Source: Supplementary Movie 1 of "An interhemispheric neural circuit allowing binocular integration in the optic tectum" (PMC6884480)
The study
The authors ask how zebrafish larvae, whose retinal fibres to the optic tectum all cross to the opposite side, use visual information from the two eyes when hunting. They study a set of midbrain neurons (ITNs) labelled by a Gal4 line, and test hunting in larvae in which some of these cells were removed on one side with a 2-photon laser, compared with controls.

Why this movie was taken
It is the control example, paired with Supplementary Movie 2 of an ablated larva. One unablated 6 dpf larva (control background ITN Gal4, UAS:GCaMP3) swims freely in a dish with paramecia as prey. No fluorescence is shown: this is a single-panel greyscale view from above, with infrared dark-field lighting (850 nm LED ring), so the animal looks bright on a dark ground. The methods give 100 frames per second for these recordings; the movie is slowed down 10x. No clock or scale bar is visible in the two frames seen.

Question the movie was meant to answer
How does an unablated larva move its body, tail and eyes when prey is nearby, and what happens between larva and prey?

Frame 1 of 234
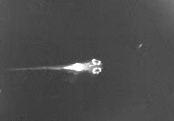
A 6-day-old zebrafish larva finds prey by sight and closes in with short tail-driven swim bouts separated by glides or pauses. Its retinal ganglion cells all project to the opposite tectum, so combining the two eyes' views of a prey item requires further connections within the brain. From other work, hunting usually begins when both eyes rotate nasally, enlarging the binocular field ahead; small turns and forward swims then centre the prey before a strike. The ITNs are midbrain candidates for sharing information between the eyes. They are intact here, so this larva provides the behavioural baseline for the ablated animal; their activity is not imaged.

The larva now seems to be between bouts, or at the quiet edge of one, because its tail trails almost straight behind the trunk. A small elongated target, probably a paramecium, lies ahead and to its left, roughly 25° off the body axis and a little under half a body length from the snout. The front ends of both eyes tilt toward the midline, so the eyes may already be converged and the hunt under way. A single frame cannot establish that, since resting eyes also tilt somewhat and no earlier posture is available for comparison.

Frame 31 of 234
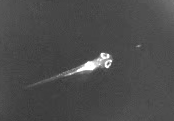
The larva has started hunting: its eyes converge as a single swim bout turns it toward the prey. It holds still through frame 14, then beats the far half of its tail repeatedly for about 150 ms, if each movie frame is one recorded frame. The tip curls left, the prey's side, every three frames or so, about 30 beats per second, and swings back between, with the early bends biased left, before the body straightens near frame 30. From other work, hunting bouts beat at 20–35 Hz, and such left–right asymmetry sets the size of the turn (PMC3650304). The bout turns the larva about 20° left and shortens the snout-to-prey gap by roughly a third, leaving the nearly stationary prey about 5° off its axis.

As the head turns, mostly in frames 17–20, the right eye rotates nasally by about 25° and the left by about 10°, and both stay there. The slight tilt in frame 1 was therefore closer to a resting posture. In other larvae too, the eye opposite the prey converges more with the first swim (PMC3650304). The prey should now fall within an enlarged binocular zone. Probably, tectal signals recruited the eye muscles and brainstem steering pathways together, with spinal circuits shaping the tail wave.

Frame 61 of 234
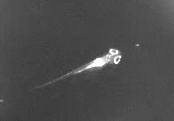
The larva has moved from orienting to approaching: one gentle, mostly forward bout carries it toward the same prey while its eyes stay converged. It first pauses almost motionless through frame 48, with the prey ahead. The far tail then beats evenly to left and right, about three cycles between frames 49 and 58, and is straight by frame 60. Most of the advance falls between frames 51 and 56, and there is little coasting afterward, as expected where water drag soon halts so small a body.

The bout moves the larva about a tenth of a body length and cuts the gap by roughly a third, with only a degree or two of turn. The prey remains slightly left of the axis. Probably, updated tectal input set this weaker, more symmetric spinal drive, while sustained eye-muscle drive held convergence. A second particle appears far behind, with no visible response from the larva.

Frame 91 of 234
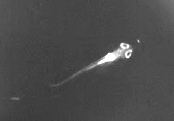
The larva is closing in on the same prey with two small bouts in quick succession, its eyes still converged. In each, the far tail beats left and right, about two cycles in frames 65–74 and about three in frames 81–91, while the head edges forward. A pause of only about six frames separates them, and at frame 91 a slight left bend remains at the tail tip. Pauses are shorter than before the previous bout, so the larva is now correcting its position more often.

Together the bouts advance it about a seventh of a body length and roughly halve the gap. The first turns it about 4° left; the second adds no further left turn. Meanwhile the prey drifts slowly leftward, so it now lies farther off the axis than before. Probably, the tectum is updating weak spinal drive from each new view. No strike or jaw opening is visible.

The particle behind moves steadily, so it is probably another paramecium; converged eyes may see little there, or attention may be fixed on the target.

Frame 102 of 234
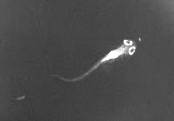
The larva starts a new, stronger bout toward the same prey, after using the previous pause to finish its last tail stroke and hold still. The residual left bend at the tail tip straightens by about frame 95, and the body stays nearly motionless through frame 98. The tail then alternates almost frame by frame: the far tail curls left, the prey's side, at frame 100, swings right at 101, and by 102 bends left again in a broad S much deeper than in the last two bouts. The head moves only as these bends grow, advancing about 5% of a body length; its heading swings left and partly back with the strokes, for a net turn of a degree or two.

The prey shifts slightly ahead, so the gap narrows by only about 30%, and it lies slightly closer to the axis. The eyes stay converged, which fits continued pursuit. Probably, stronger brainstem drive is recruiting more spinal motor neurons and tail muscle. This could be the opening of a strike or just a larger approach bout: the mouth is not resolved, and no contact is visible yet.

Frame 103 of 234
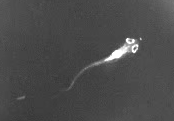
The larva drives its bout into the opposite half-stroke, thrusting itself straight at the prey. In this single step, about 10 ms if each movie frame is one recorded frame, the middle and far tail sweep across to the right while the tip trails behind, still curled left. The bend is therefore travelling down the body, pushing water backward. The head advances about 3% of a body length, nearly as much as in the whole opening of the bout, and turns a few degrees left, bringing the prey almost onto the axis.

From other work, such alternation arises as spinal circuits excite muscle on one side while crossed inhibition silences the other, with a head-to-tail delay. The speed suggests stronger drive than in the earlier approach bouts.

The eyes stay converged. The prey shifts slightly ahead, either by swimming or pushed by water before the snout, but the larva gains on it. A strike looks likelier, though no contact or mouth opening is resolved.

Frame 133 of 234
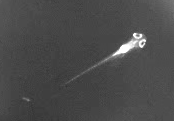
The larva completes its lunge and probably captures the prey, so the bout that began near frame 99 now looks like a capture strike rather than another approach. At frame 104 the paramecium lies directly before the snout; one step later, about 10 ms, it is gone and does not reappear beside or behind the head. The head surges straight forward by about 6% of a body length between frames 103 and 108, most of it by frame 106, so the prey vanishes while the mouth is passing through its position. From other work, larvae open the jaws and expand the mouth floor to draw prey in by suction; neither movement is resolved here. The prey could instead be hidden under the head.

The distance from swim bladder to eyes also looks about 7% shorter from frame 103 on, so the head is perhaps pitched upward; in other larvae the final capture swim includes dorsal flexion, striking prey from below (PMC4386024).

Spinal drive probably ends soon after: one more right and left stroke follow, and by frame 108 only a slight bend remains near the tail tip. The larva then merely creeps forward. Its eyes remain converged through frame 133, so the oculomotor hunting state probably outlasts the swim command. The paramecium behind still draws no visible response.

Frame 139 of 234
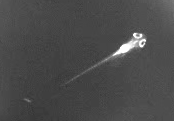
The larva rests after its probable capture: it makes no swim movement over this interval, about 60 ms if each movie frame is one recorded frame. Its head stays in place and its tail is straight, so the slow creep after the lunge has ended and the spinal swim circuits are probably silent. The eyes keep the same converged angle, which means the eye muscles are probably still receiving tonic nasal drive although no target is visible ahead.

The prey has still not emerged from around the head, roughly 0.3 s after it vanished. This modestly strengthens the case for capture, although a paramecium stalled beneath the head would also stay hidden. The other one, far behind the tail, glides about 1–2% of a larval body length, roughly along its own long axis, as expected of a ciliate swimming under its own power. The larva makes no visible response to it.

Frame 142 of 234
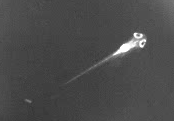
The larva stays at rest, with no new swim bout over about 30 ms if each movie frame is one recorded frame. Its trunk and tail remain straight and its head holds its heading; the small apparent shift of the left eye is too close to frame-to-frame variation to count as an eye movement. The eyes therefore remain converged, so tonic nasal drive to the eye muscles probably continues while the spinal swim circuits are quiet. The hunting posture has not yet been released, even though no prey is visible ahead.

The targeted paramecium has still not reappeared, but so short an interval adds little to the case for capture. Behind the tail, the other paramecium advances about another 1% of a larval body length along its long axis, consistent with steady ciliary swimming, and the larva does not visibly respond.

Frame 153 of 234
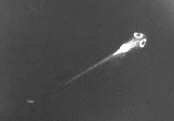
The larva stays at rest in its hunting posture for about another 110 ms if each movie frame is one recorded frame. Its tail remains straight, its head holds position and heading, and neither eye rotates measurably. The spinal swim circuits are therefore probably still silent while tonic drive holds the eyes converged, now nearly 0.5 s after the prey vanished. The eye posture clearly does not depend on ongoing swimming or on a visible target ahead. The larva could be handling captured prey, but no jaw movement is resolved. The target has still not reappeared.

The paramecium behind the tail is the only thing that moves: it advances 2–3% of a larval body length while its long axis gradually swings by about 20°. Its cilia are probably steering it through a gentle turn, or this is part of the helical path known for swimming paramecia. It comes slightly nearer the tail tip without provoking a visible response.

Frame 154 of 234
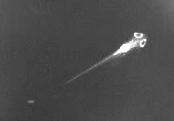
The larva does not visibly change over this single step, about 10 ms if each movie frame is one recorded frame. Its head, trunk and straight tail hold their positions, and both eyes keep the same converged angle, so the hunting eye posture persists while the spinal swim circuits are probably still quiet. The faint tail tip looks slightly shorter, but it sits at the limit of detection and no bend accompanies it, so it does not mark the start of a bout.

The targeted paramecium has not reappeared, though so brief a step adds almost nothing to the case for capture. The other one, behind the tail, shifts by under 1% of a larval body length, in line with its earlier slow ciliary swimming, and the larva shows no response to it.

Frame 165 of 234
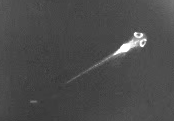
The larva keeps resting in its hunting posture for about another 110 ms, if each movie frame is one recorded frame. Its head and straight tail stay put and neither eye rotates measurably, so the spinal swim circuits are probably still silent while the eye muscles hold convergence, now nearly 0.6 s after the prey vanished. From other work, eye convergence commonly outlasts the strike before the eyes return to rest; that release has not begun here. The target still has not emerged from around the head, which adds slightly to the case for capture.

The paramecium behind the tail glides about 3% of a larval body length, now along a steady long axis, so its earlier turn has ended. If the larva is about 4 mm long, typical for this age, that is roughly 1 mm/s, a plausible speed for ciliary swimming. The larva still shows no visible response to it.

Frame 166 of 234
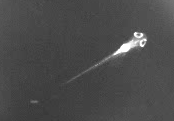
The larva does not visibly change over this single step, about 10 ms if each movie frame is one recorded frame. Its head, trunk and straight tail hold their positions and both eyes keep their converged angle, so the post-strike state continues: probably silent spinal swim circuits alongside tonic nasal drive to the eye muscles. The faint tail tip can be followed slightly farther back than a moment ago, with no bend or head movement. That supports reading its apparent shortening at frame 154 as a detection limit, not muscle activity.

The targeted paramecium has still not reappeared, but so brief a step adds almost nothing to the case for capture. The one behind the tail moves by roughly half a percent of a larval body length along its long axis, within its earlier range of ciliary swimming, and the larva shows no response to it.

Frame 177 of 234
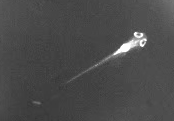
The larva keeps holding its hunting eye posture without swimming for about another 110 ms, if each movie frame is one recorded frame. Its head and straight tail stay in place and neither eye rotates measurably, so convergence has now lasted just over 0.7 s after the prey vanished, with no sign of release. Probably, sustained nasal drive to the eye muscles continues while the spinal swim circuits stay silent. The target still has not emerged from around the head, which fits capture without proving it.

The paramecium behind the tail advances nearly 3% of a larval body length, at about its earlier speed. It glides straight at first, then from about frame 171 its long axis swings gradually by 10–15°, its leading end veering away from the larva's tail. A second turn after a straight stretch fits either helical swimming or ciliary steering. The motionless larva shows no visible response to it.

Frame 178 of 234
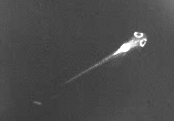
The larva does not visibly change over this single step, about 10 ms if each movie frame is one recorded frame. Its head and straight tail hold their positions and both eyes keep their converged angle, so the post-strike state persists: probably tonic nasal drive to the eye muscles with silent spinal swim circuits. The targeted paramecium is still not seen, but so short a step adds almost nothing to the case for capture.

The paramecium behind the tail moves forward by up to about 1% of a larval body length, and its long axis tilts perhaps a few degrees further in the direction of the turn that began near frame 171. The step is larger than its recent average, but it probably reflects uneven refreshing of the compressed video rather than a burst of ciliary beating. The larva shows no response to it.

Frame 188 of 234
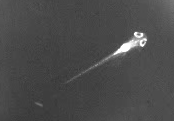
The larva still does not swim or release its hunting eye posture over about another 100 ms, if each movie frame is one recorded frame. Its trunk and tail stay straight, its head keeps its place and heading, and neither eye rotates measurably. Convergence has therefore lasted about 0.8 s since the prey vanished, so the probable nasal drive to the eye muscles has far outlasted the brief strike command. The target has not emerged, which remains consistent with capture.

The paramecium behind the tail moves about 2% of a larval body length, nearly all of it by frame 186, and then stalls. Its long axis swings only about 5° further in the same sense, its leading end still veering away from the larva's tail. The slowing suggests its forward ciliary drive is weakening or its path is tilting out of view. The larva shows no visible response to it.

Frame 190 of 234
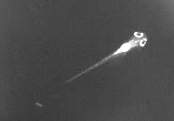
The larva does not visibly change over this short interval, about 20 ms if each movie frame is one recorded frame. Its head and trunk hold their positions and both eyes keep their converged angle, so the post-strike state continues: probably tonic nasal drive to the eye muscles while the spinal swim circuits stay silent. The faint tail tip looks marginally different, but no bend travels along the tail and the head does not move, so this is not the start of a bout. The target is still not seen, which adds almost nothing to the case for capture over so brief a time.

The paramecium behind the tail shifts by less than 1% of a larval body length at most, with one end moving slightly and the other hardly at all. That is too small, given the uneven refreshing of the compressed video, to tell swimming from a slight tilt of the cell. The larva shows no response to it.

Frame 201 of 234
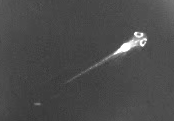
The larva still holds its hunting eye posture without swimming for about another 110 ms, if each movie frame is one recorded frame. Its trunk and tail remain straight, its head keeps its place and heading, and neither eye rotates measurably. Convergence now lasts about 0.95 s past the prey's disappearance, so nasal drive to the eye muscles probably continues with spinal swim circuits silent. The target has not emerged, which fits capture without proving it.

The paramecium behind the tail reverses. From about frame 192 it backs up along its own long axis by nearly 2% of a larval body length, and from about frame 195 its axis swings by roughly 20°, turning the former leading end back toward the level of the larva's tail. Backing up and then pivoting is how the avoiding reaction of Paramecium begins, when a calcium action potential reverses the ciliary beat (PMC8208649); that is a likely reading, though no obstacle is visible. The cell also looks shorter, so it may be tilting in depth, and a steep helical turn remains possible. The larva does not visibly respond.

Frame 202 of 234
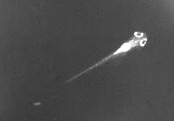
The larva does not visibly change over this single step, about 10 ms if each movie frame is one recorded frame. Its head and trunk hold their positions, its tail stays straight with no travelling bend, and both eyes keep their converged angle. The post-strike state therefore persists, probably with tonic nasal drive to the eye muscles and silent spinal swim circuits. The target is still not seen, but so brief a step adds almost nothing to the case for capture.

The paramecium behind the tail tilts its long axis by perhaps 5–10° while its centre hardly moves, in the same sense as the pivot that accompanied its backing. The cilia are probably still reorienting the cell, but a tilt this small in one step could also come from uneven refreshing of the compressed video. The larva shows no response to it.

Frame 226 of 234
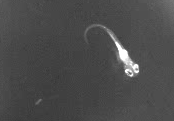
The larva breaks its rest of more than a second with a violent right turn and, within it, lets go of its hunting eye posture. It lies still through frame 222. By frame 225, about 30 ms later if each movie frame is one recorded frame, its head has swung just over 100°, and by frame 226 it has already recoiled about 15° left. The trunk shifts by less than a tenth of a body length, so the larva is pivoting rather than thrusting forward. The tail forms a deep C on the turn side, far more bent than in any hunting bout.

The eyes rotate outward during the same frames, their summed convergence falling from about 60° to about 25°, roughly the posture before the hunt. The drive that held them converged therefore ends with this bout.

Probably, strong one-sided brainstem drive contracted the right trunk and tail muscle together. The shape resembles an escape C-start, but a large routine turn is possible and no trigger is visible. In other larvae, a bout away from the prey commonly ends a hunt as vergence returns to baseline (PMC6557330).

The turn uncovers the strike site, and no paramecium is there. This strengthens the case for capture, though prey carried with the head or pushed aside could be missed. The distant paramecium pivots about 40° more and creeps forward along its new axis, as expected at the end of an avoiding reaction. It was directly behind the larva and now lies off its right side, so the turn does not aim at it so far.

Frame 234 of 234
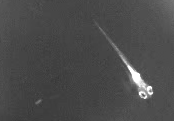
The larva turns the sharp bend into a burst of forward swimming, then stops. Its tail reverses from the deep right C toward the left within a step or two, then keeps alternating through about two more cycles, with each bend running toward the tip and weakening until the tail is straight at frame 234. That is roughly 30 beats per second if each movie frame is 10 ms. The head swings left and right with the first strokes, then settles only about 5° left of its frame-226 heading while advancing over a quarter of a body length, most of it by frame 230.

Probably, one-sided turning drive gave way to rhythmic left-right spinal activity that soon faded. The sequence fits an escape or a vigorous routine turn, and still no trigger is visible.

The eyes stay at their slight resting tilt, with a summed convergence of about 25°, matching the first frame, so the hunting posture does not return. The larva moves slightly farther from the remaining paramecium, with no new prey visible ahead, so this bout looks like relocation, not renewed pursuit.

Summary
A zebrafish larva hunts by turning visual input into coordinated eye movements and discrete tail-driven swim bouts. If each movie frame is one recorded frame, the hunt lasts about 0.9 s. At 0.15–0.30 s, the larva beats its tail with a leftward bias, turns roughly 20° left and converges its eyes on a paramecium ahead. Three smaller bouts between 0.48 and 0.93 s bring it closer; the first pause lasts about 0.2 s and the later ones only about 0.05 s. At about 1.0 s a stronger bout drives the head straight forward, and the prey vanishes at the mouth at 1.05 s. In other larvae, four or five such bouts, with shortening pauses, precede a capture swim (PMC3650304).

The larva then rests for over a second with its eyes still converged. At about 2.2 s it makes a sharp right turn, during which the eyes return to their resting angle, swims a short burst and stops at 2.33 s. Probably, the tectum updates brainstem and spinal drive between bouts, while a separate, more sustained signal holds the eyes. The ITNs are intact, but their activity is not shown, so their contribution cannot be read from this movie.

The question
The movie answers the movement part clearly and the outcome partly. The larva orients and converges its eyes (frames 15–30), approaches in small bouts with convergence held (49–93), then lunges (99–108). Each bout consists of several left–right tail beats, at roughly 30 per second in the orienting and approach bouts, and the prey ends up almost on the body axis (frame 103).

Capture is very likely: the paramecium lies before the snout at frame 104, is gone at 105, never re-emerges, and is absent from the strike site uncovered at frame 226. The authors' own description of the movie calls it a successful capture swim. Jaw opening and swallowing are not resolved. One control hunt cannot show what ITNs do, or how typical this sequence is; that requires the ablated larva and many trials.

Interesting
1. Convergence outlasts the strike by over a second without swimming or a visible target (frames 105–222), then falls from about 60° to about 25° within the turn (frames 223–226). This suggests a persistent oculomotor state that is switched off together with a new bout. Confidence in both persistence and release is high; in the shared command, moderate. Test: measure eye angles at higher resolution after hits and misses.

2. The larva turns right by just over 100° in about 30 ms without a visible trigger (frames 223–225). The ablated larva of Supplementary Movie 2, which never strikes, ends its pursuit with a similar sharp turn, also as its eyes release. That makes a turn that ends the hunt more likely than an escape, with low to moderate confidence from two animals. From other work, vergence returns to baseline after a bout away from the prey (PMC6557330). Test: film faster, monitor vibration, and image or ablate Mauthner cells.

3. The remaining paramecium stalls at about frame 186, backs up along its own axis (frames 192–204), pivots by about 65° in all, and creeps forward in a new direction. This fits the avoiding reaction, in which a calcium action potential reverses the ciliary beat (PMC8208649). It begins while the larva is motionless, so flow from the turn cannot have caused it. Confidence is moderate, because the cell also appears to tilt in depth. Test: film paramecia from two angles with and without larvae.

